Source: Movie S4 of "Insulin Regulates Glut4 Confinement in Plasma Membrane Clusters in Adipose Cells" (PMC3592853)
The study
The authors isolate fat cells from rat epididymal fat pads, transfect them with GLUT4 carrying an extracellular HA tag and the photoswitchable fluorescent protein EOS (HA-GLUT4-EOS), and image them 18-24 h later. They ask how GLUT4 is organised and moves in the plasma membrane, and what insulin does to this.

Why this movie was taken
It is one of several example recordings of single molecules used to describe how GLUT4 moves. A 405 nm pulse switches a sparse few EOS molecules from green to red emission; the activated ones are excited at 561 nm and imaged by TIRF/FPALM, which favours molecules at or near the plasma membrane. One greyscale panel, a small, strongly enlarged field in which camera pixels are visible; bright signal on the noisy background is taken as activated GLUT4-EOS. The caption does not say whether the cell was basal or insulin-stimulated. Frames are 0.2 s apart, with a printed clock from 0.0 to 20.6 s. Scale bar 1 µm.

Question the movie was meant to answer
How does an individual GLUT4 molecule move in the plasma membrane over time, and over what area?

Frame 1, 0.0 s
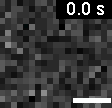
GLUT4 is the transporter that lets fat cells take up glucose on demand. In adipocytes generally, most GLUT4 is held in intracellular vesicles without insulin; insulin signalling through Akt speeds delivery and fusion of these vesicles at the plasma membrane, while endocytosis returns the transporter inside. Once in the membrane, a GLUT4 molecule may diffuse freely through the lipid bilayer, or be held in clusters, at endocytic sites such as clathrin-coated pits, or by the cortical cytoskeleton. The experiment tests which by lighting up a sparse few HA-GLUT4-EOS molecules and following each until its EOS bleaches or goes dark, or the molecule leaves the TIRF layer. Spread over several micrometres would suggest free diffusion; a small, persistent territory would suggest confinement or tethering.

At the start, this patch of membrane, roughly 3 µm across, shows no convincing activated GLUT4. A single emitter should blur over about two or more of these ~0.16 µm pixels, whereas the brighter pixels here are mostly isolated and scattered, as camera noise would be. GLUT4 is probably still present, but with its EOS unconverted or dark, so this frame reveals neither its abundance nor its motion, nor whether the cell is insulin-stimulated.

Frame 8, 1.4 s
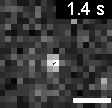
One GLUT4 molecule has now probably become visible through conversion of its EOS tag. The authors' overlaid track begins at 1.0 s, when its signal is barely above noise. The signal is clear at 1.2 s, and by 1.4 s it forms a compact spot about 0.3 by 0.5 µm, the blur expected of a point emitter rather than the size of a GLUT4 cluster. This rise within about 0.4 s suits photoconversion, with its first frame perhaps only partly exposed. A vesicle carrying an already converted molecule into the TIRF layer could look the same, so this is not evidence of insulin-driven delivery.

Over these 0.4 s the track spans only about 0.1 µm, close to the likely localisation error. A membrane protein diffusing at, say, 0.1 µm²/s would typically move about 0.4 µm, so GLUT4 may be slow or held here, but three positions cannot separate tethering from chance.

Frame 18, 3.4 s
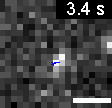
The tracked GLUT4 molecule stays almost in place until 3.0 s, then makes its first sizeable step. From 1.4 to 3.0 s its positions remain within about 0.13 µm, a scatter of only about 0.03 µm along each axis and no more than localisation error, although diffusion at 0.1 µm²/s would typically carry it about 0.8 µm. This strengthens the earlier hint that GLUT4 is slow or held, probably in a cluster, at an endocytic site or by cortical cytoskeleton. A vesicle docked just beneath the membrane could look equally still. The signal dims around 1.8-2.0 s and recovers, probably EOS fluctuation and noise rather than movement out of the TIRF layer.

Between 3.0 and 3.4 s the spot's centre moves about 0.12-0.15 µm sideways, widening the track to roughly 0.24 µm. GLUT4 may be loosening from its site or exploring a larger confined area, but one step on a misshapen, noisy spot cannot distinguish these.

Two other sources are visible. A faint spot about 0.8 µm away has flickered at one fixed site since 0.2 s, clearly at 1.0, 2.8 and 3.2 s; it may be another held GLUT4, a deeper vesicle or autofluorescence. At 3.4 s a brighter emitter, probably another activated GLUT4, appears at the edge of the field about 1.4 µm away.

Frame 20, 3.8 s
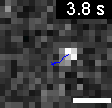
The tracked GLUT4 molecule has now left the site where it was held, so it was only temporarily immobilised. It moves about 0.2 µm by 3.6 s and another 0.1 µm by 3.8 s, ending roughly 0.5 µm from its early positions, well beyond localisation error. Its whole spot shifts through intermediate positions and leaves only background behind, which makes the step before 3.4 s look like the real start of this escape.

About 0.3 µm in 0.4 s corresponds to roughly 0.06 µm²/s, plausible for a membrane protein diffusing in the bilayer, so GLUT4 has probably come free of a cluster, scaffold or cytoskeletal barrier. The fairly consistent heading at under 1 µm/s would also fit a vesicle carried along microtubules, but so few steps can look directed by chance. The spot stays bright, so there is no sign of GLUT4 being internalised out of the TIRF layer.

The second emitter fades and is gone by 3.8 s, through EOS darkening or movement out of view.

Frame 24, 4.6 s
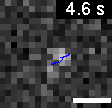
The GLUT4 molecule stops briefly at its new position, then turns back, so its escape looks like one leg of stop-and-go wandering rather than a sustained run. From 3.8 to 4.2 s its positions stay within about 0.06 µm, whereas diffusion at the roughly 0.06 µm²/s of the escape itself would typically carry it about 0.3 µm. GLUT4 may have met a second holding site or a cytoskeletal barrier, though a pause of only three frames could easily be chance.

The return has already begun by 4.4 s, about 0.1 µm back, and by 4.6 s the reversal totals about 0.28 µm, leaving GLUT4 roughly 0.25 µm from the early site. This weakens the idea of a vesicle carried steadily along a microtubule, although motors can reverse, and favours diffusion within a limited area. The signal also dims modestly and spreads, as expected if GLUT4 moved during the exposure. EOS fluctuation or movement deeper into the cell could also dim it, and the weak spot makes this last position less certain.

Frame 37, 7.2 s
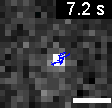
The GLUT4 molecule now wanders back and forth within a small patch of membrane instead of spreading outward, so confinement fits better than free diffusion. It reaches one side by 5.0-5.2 s, crosses about 0.35 µm to the other side by 6.0 s, is back near the first side at 7.0 s and lies near the middle by 7.2 s, its whole spot shifting with the track. All its steps since 3.0 s together give an apparent diffusion of about 0.025 µm²/s, less than the escape leg alone suggested. Even at that rate free diffusion would typically carry GLUT4 about 0.5 µm in these 2.6 s, yet its net displacement is only about 0.1 µm. The track stays within about 0.5 by 0.35 µm, and the early escape now looks like a move within this territory. The faint neighbour flickers at its old site throughout, so movement of the whole cell cannot explain the wandering.

A cortical actin corral or loose retention in a GLUT4 cluster could cause this, as could a vesicle jiggling on a tether. The repeated reversals further weaken steady motor transport. The signal recovers to a bright, compact spot, so the 4.6 s dimming was not lasting internalisation; a second EOS molecule lighting up nearby cannot be excluded.

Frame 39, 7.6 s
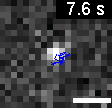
The GLUT4 molecule keeps exploring its small territory, now entering a flank it had not visited, which is what a loosely confined membrane protein would do. It steps about 0.1 µm sideways by 7.4 s, then turns and moves about 0.15 µm by 7.6 s, for a net shift of nearly 0.2 µm. Its scatter while nearly still before 3.0 s was about 0.03 µm along each axis, so these steps exceed localisation error and the movement is probably real. Free diffusion at the roughly 0.025 µm²/s measured since 3.0 s would typically give about 0.2 µm, so over this short stretch nothing visibly restrains GLUT4.

The overall span remains about 0.5 by 0.35 µm, but the new positions fill an empty corner of it. GLUT4 therefore appears to wander over a two-dimensional patch, which slightly weakens shuttling along a single filament. An actin corral, cluster retention or a tethered vesicle all remain possible. The molecule stays bright, giving no sign of internalisation.

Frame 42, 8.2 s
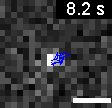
The GLUT4 molecule turns back from the flank it had just entered and returns across its territory, so it remains mobile but still does not spread outward. It moves less than 0.1 µm by 7.8 s, then takes two steps of roughly 0.13-0.17 µm each, ending by 8.2 s within about 0.1 µm of the site where it was first held. The brightest part of the spot shifts by more than a pixel in the same direction, well beyond localisation error.

All its steps since 3.0 s still give about 0.025 µm²/s, in the range of membrane diffusion. Sustained freely over those 5 s, that rate would typically carry GLUT4 about 0.7 µm from where it started moving, yet it is back almost where it began and the track still spans only about 0.5 µm. Local mobility with repeated turning back suggests a corral or loose retention rather than a rigid anchor, although a vesicle on a flexible tether could also do this. At 8.0 s the spot spreads without losing total signal, as expected from motion during exposure, so there is no sign of internalisation.

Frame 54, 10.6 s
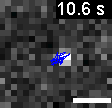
The GLUT4 molecule crosses its territory again without enlarging it, which strengthens the case for confinement with mobility inside. It moves back toward the middle by 8.6 s, stays around there until 9.4 s and returns to its 8.2 s end by 9.8 s. By 10.6 s its whole spot has crossed nearly 0.4 µm toward the opposite end. The crossing alone would correspond to about 0.05 µm²/s, but it is one of the fastest stretches; all steps since 3.0 s average about 0.02 µm²/s.

Even at 0.02 µm²/s, free diffusion would typically carry GLUT4 about 0.8 µm over the time since it began to move. The track instead remains about 0.5 by 0.35 µm, its new segments mostly retracing and filling in the old area. A leaky actin corral or loose retention in a cluster is therefore likely, though a flexibly tethered vesicle still fits. The dimmer, spread spot at 10.4 s suits movement during exposure, but one EOS molecule darkening as a neighbour lights up could mimic the crossing.

The faint fixed neighbour, last clear at 8.8 s, has faded to background, while the tracked molecule continues.

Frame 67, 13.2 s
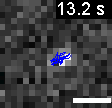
The GLUT4 molecule lingers near one end of its territory, edges outward and then turns back, as expected at a leaky barrier or the limit of a tether. From 10.6 to 11.6 s it stays within about 0.1 µm beside that end, drifts to the edge by 11.8-12.6 s, barely extends the track by 12.8 s, and lies back toward the middle by 13.2 s. The edge moves outward by less than 0.05 µm, leaving the territory at about 0.55 by 0.35 µm. All steps since 3.0 s now average about 0.017 µm²/s, and free diffusion at that rate would typically carry GLUT4 about 0.8 µm over those 10 s.

Clathrin-coated pits are typically only 0.1-0.2 µm wide, so simple trapping in one fixed pit fits poorly. An actin corral or a wider GLUT4 cluster still fits. So does a tethered vesicle: earlier tracking in 3T3-L1 adipocytes found GLUT4 vesicles restricted to a mean radius of about 160 nm [PMC10600063], similar to the spread seen here.

The spot dims at 12.4 s and recovers, so GLUT4 was not lastingly internalised. The irregular spot at 12.8 s and broad one at 13.2 s suit motion during exposure, or a second EOS nearby, which makes the return less certain.

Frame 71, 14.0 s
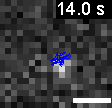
The GLUT4 molecule really has left the end of its territory that it reached by 12.8 s, and it now explores the flank across the territory's long axis. It is already moving toward that flank at 13.4 s, reaches it by 13.6 s and stays there to 14.0 s, while the signal at the old end fades to background by 13.8 s. This makes the return suspected at 13.2 s more secure, although one EOS darkening as a neighbour lights up remains possible.

The spot shifts by about 0.2 µm in 0.8 s, mostly by 13.6 s, and then lingers. Free diffusion at the 0.017 µm²/s averaged since 3.0 s would typically give about 0.23 µm, so this short stretch alone shows no restraint. However, the track extends the flank by only about 0.03 µm, within localisation error, leaving the territory near 0.55 by 0.37 µm after 13 s. GLUT4 is probably meeting a soft boundary on this side too, as an actin corral, a wide cluster or a flexible vesicle tether would impose. The uneven spot is still visible, so there is no sign of internalisation.

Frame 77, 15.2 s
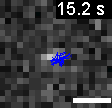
The GLUT4 molecule leaves the flank it was exploring and crosses to another edge of its territory, again without breaking out, so confinement with mobility inside still fits best. Its signal begins to withdraw from the flank by 14.2 s, lies mainly toward one end of the long axis at 14.6 s, and spreads back toward the middle at 15.0 s. By 15.2 s it is a compact spot on the opposite shoulder, with the flank close to background.

The net shift is about 0.3-0.4 µm in 1.2 s, slightly more than the 0.3 µm expected of free diffusion at the roughly 0.016 µm²/s averaged since 3.0 s, so nothing holds GLUT4 rigidly over this interval. Yet the track only fills in that shoulder and stays about 0.55 by 0.37 µm after 14 s. The average rate is itself lowered by repeated turning back, and even so it would typically carry a free molecule about 0.9 µm since 3.0 s. A leaky actin corral, wide cluster or flexibly tethered vesicle remains possible. The signal dims at 14.4 and 14.8 s but recovers, favouring EOS fluctuation or motion during exposure over internalisation; alternating nearby emitters could still mimic the crossing.

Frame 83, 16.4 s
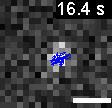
The GLUT4 molecule drifts back from the shoulder to the middle of its territory, and from about 15.8 s a second activated EOS may be shining beside it. Its signal sits along the near side at 15.4 s, spreads inward by 15.6 s and is centred from 15.8 s. The net shift is only about 0.2 µm, against 0.27 µm expected at 0.015 µm²/s, too short a stretch to test confinement, but the track stays near 0.55 by 0.37 µm after 15 s, so confinement still holds.

The signal also becomes brighter and wider together, reaching roughly 0.6 by 0.8 µm at 16.4 s. Movement during exposure alone would spread the light but not add to it. A newly converted or recovering neighbour would do both: from 16.2 to 16.4 s the shape is better described by two emitters about 0.35 µm apart than by one, and this would fit GLUT4 retained in a cluster or sharing a tethered vesicle. However, the total signal is no greater than at 7.6 or 9.4 s, so one EOS returning to full brightness while GLUT4 moved, plus noise, explains it too. If two emitters overlap, the tracked position is partly their average, making motion estimates here less reliable. Nothing suggests internalisation.

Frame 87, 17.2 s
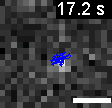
The GLUT4 molecule again crosses its territory from side to side without leaving it. Its signal moves away from the 15.2 s shoulder to the opposite part of the same long side at 16.6-16.8 s, lies near the middle at 17.0 s, and by 17.2 s is on the flank across from it, where it lingered around 14 s. That crossing is about 0.3 µm in 0.4 s. It resembles the fast escape leg before 3.8 s, but both are among the quickest stretches of a track whose steps average about 0.015 µm²/s since 3.0 s, so they show that GLUT4 is not rigidly held rather than measure its diffusion. The track stays near 0.55 by 0.37 µm after 16 s. Returning to the same flank fits a persistent soft boundary, from an actin corral, wide cluster or flexible vesicle tether.

The extra brightness at 16.4 s is gone by 16.6 s, so any second EOS shone only briefly; this weakens the earlier case for a neighbour, and with it that hint of clustering. Alternating emitters could still mimic the crossing. The spot remains dimmer than at 16.4 s but visible at 17.2 s, with no sign that GLUT4 is leaving the TIRF layer for good.

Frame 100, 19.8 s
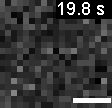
The GLUT4 molecule's visible record ends while it is still at the edge of its territory, most likely because its EOS tag bleached or went dark. Until then it keeps wandering: it crosses from the flank to one end of the long axis by 17.6 s, stays mainly around that end and the nearby middle through 19.0 s, and is weak and central at 19.2-19.4 s. At 19.6 s a compact spot lies at the opposite end of the long axis, where GLUT4 had paused at 3.8 s and turned back after 12.8 s. By 19.8 s only background remains.

Loss within a single 0.2 s frame interval, with no spot elsewhere, suits one emitter switching off. Escaping this field so quickly would need diffusion far faster than any seen here. The signal was already down to about half its usual level from 19.2 s, so a vesicle tilting or withdrawing from the TIRF layer cannot be excluded, although similar dips at 12.4 and 14.8 s recovered.

GLUT4 thus covered only about 0.55 by 0.37 µm in some 18 s. Its steps since 3.0 s average about 0.015 µm²/s, at which a free molecule would typically travel about 1 µm over the same time. It was locally mobile but confined; whether by actin, a cluster or a vesicle tether remains unresolved.

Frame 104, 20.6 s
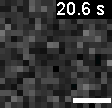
The tracked GLUT4 molecule does not reappear in the last 0.8 s, and the membrane patch shows only scattered, isolated bright pixels, as it did before the EOS tag lit up. Its earlier dimmings recovered within about 0.2-0.4 s, so this longer darkness fits bleaching better than a brief flicker. EOS-type proteins can stay dark for seconds, however, and rapid withdrawal of a vesicle from the TIRF layer remains possible. If the tag did switch off, GLUT4 itself may still be wandering in the same territory, unseen.

No neighbouring emitter lights up there, which gives no support to alternating molecules. Sparse activation means unlit GLUT4 could still share the site, so clustering is not ruled out.

The movie therefore shows one GLUT4 molecule that was mobile but confined to about 0.55 by 0.37 µm for some 18 s. One track cannot show how common this is, what imposes the boundary, or whether insulin alters it.

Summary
Fat cells control glucose uptake by moving GLUT4 between intracellular vesicles and the plasma membrane, where it has been described both as stationary clusters and as diffusing monomers [PMC10600063]. Here, sparse EOS photoconversion probably revealed one GLUT4 molecule. It was undetected at 0.0 s, tracked from 1.0 s and clear by 1.2 s. It stayed nearly still until 3.0 s, moved about 0.5 µm from its early positions by 3.8 s, paused until 4.2 s and turned back by 4.6 s. It then crossed and recrossed the same patch, including side-to-side shifts by 10.6, 15.2 and 17.2 s and a stay near one end from 10.6 to 12.8 s, without breaking out. Its steps since 3.0 s averaged about 0.015 µm²/s overall, nearer 0.025 early on, so GLUT4 appeared locally mobile but confined. Actin barriers, cluster retention or a flexibly tethered vesicle could explain this. The signal dimmed several times and recovered, was last clear at 19.6 s, lost by 19.8 s and absent at 20.6 s, most likely through EOS bleaching. A faint fixed spot about 0.8 µm away flickered until about 8.8 s, showing that the specimen was not drifting then. No delivery, fusion or internalisation was demonstrated.

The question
The movie answers partly. This GLUT4 molecule moved by alternating near-stillness with short, reversing excursions, covering about 0.55 by 0.37 µm in some 18 s; positions measured from the spot itself give nearly the same area as the drawn track. Its mean squared displacement rose for about 2 s and then levelled off near 0.065 µm², as confinement predicts, whereas free diffusion at 0.015 µm²/s would typically carry it about 1 µm. In the study's companion recording of a random-walking GLUT4 (Movie S3), the same measurement gives about 0.04 µm²/s and an area of about 1.3 by 1.7 µm in equal time, with no levelling off over 5 s. The track at 4.6 s shows escape and return; by 10.6 and 15.2 s its segments mainly refill the same area. The frames at 0.0 and 20.6 s show only background. One track cannot establish typical behaviour, the cause of confinement, insulin's effect, or whether GLUT4 was in the plasma membrane or a vesicle beneath it.

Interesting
1. GLUT4 was nearly still from 1.4 to 3.0 s, scattering no more than localisation error, then mobile. It may switch between binding and diffusion. Confidence is moderate for the change, low for binding. State-switching analysis of many tracks, with clathrin co-imaging, could test this.

2. GLUT4 repeatedly turned back within a patch wider than a typical clathrin-coated pit. This suggests a leaky corral, wide cluster or vesicle tether; its spread of about 0.17 µm resembles the 160 nm radius reported for GLUT4 vesicles in 3T3-L1 adipocytes [PMC10600063]. Confidence is high for confinement, low for its cause. Mild actin disruption, with clathrin and cluster markers, could distinguish barriers from retention; surface labelling of HA with a small antibody fragment in intact cells would show whether tracked GLUT4 is exposed outside.

3. The spot brightened and widened between 15.8 and 16.4 s, then returned to normal by 16.6 s. A second GLUT4 may have lit up about 0.35 µm away, but the total signal was no greater than at 7.6 or 9.4 s, so one EOS brightening, movement or noise could do this. Confidence is low. Intensity-step analysis and two-colour GLUT4 tracking could test for shared territories.

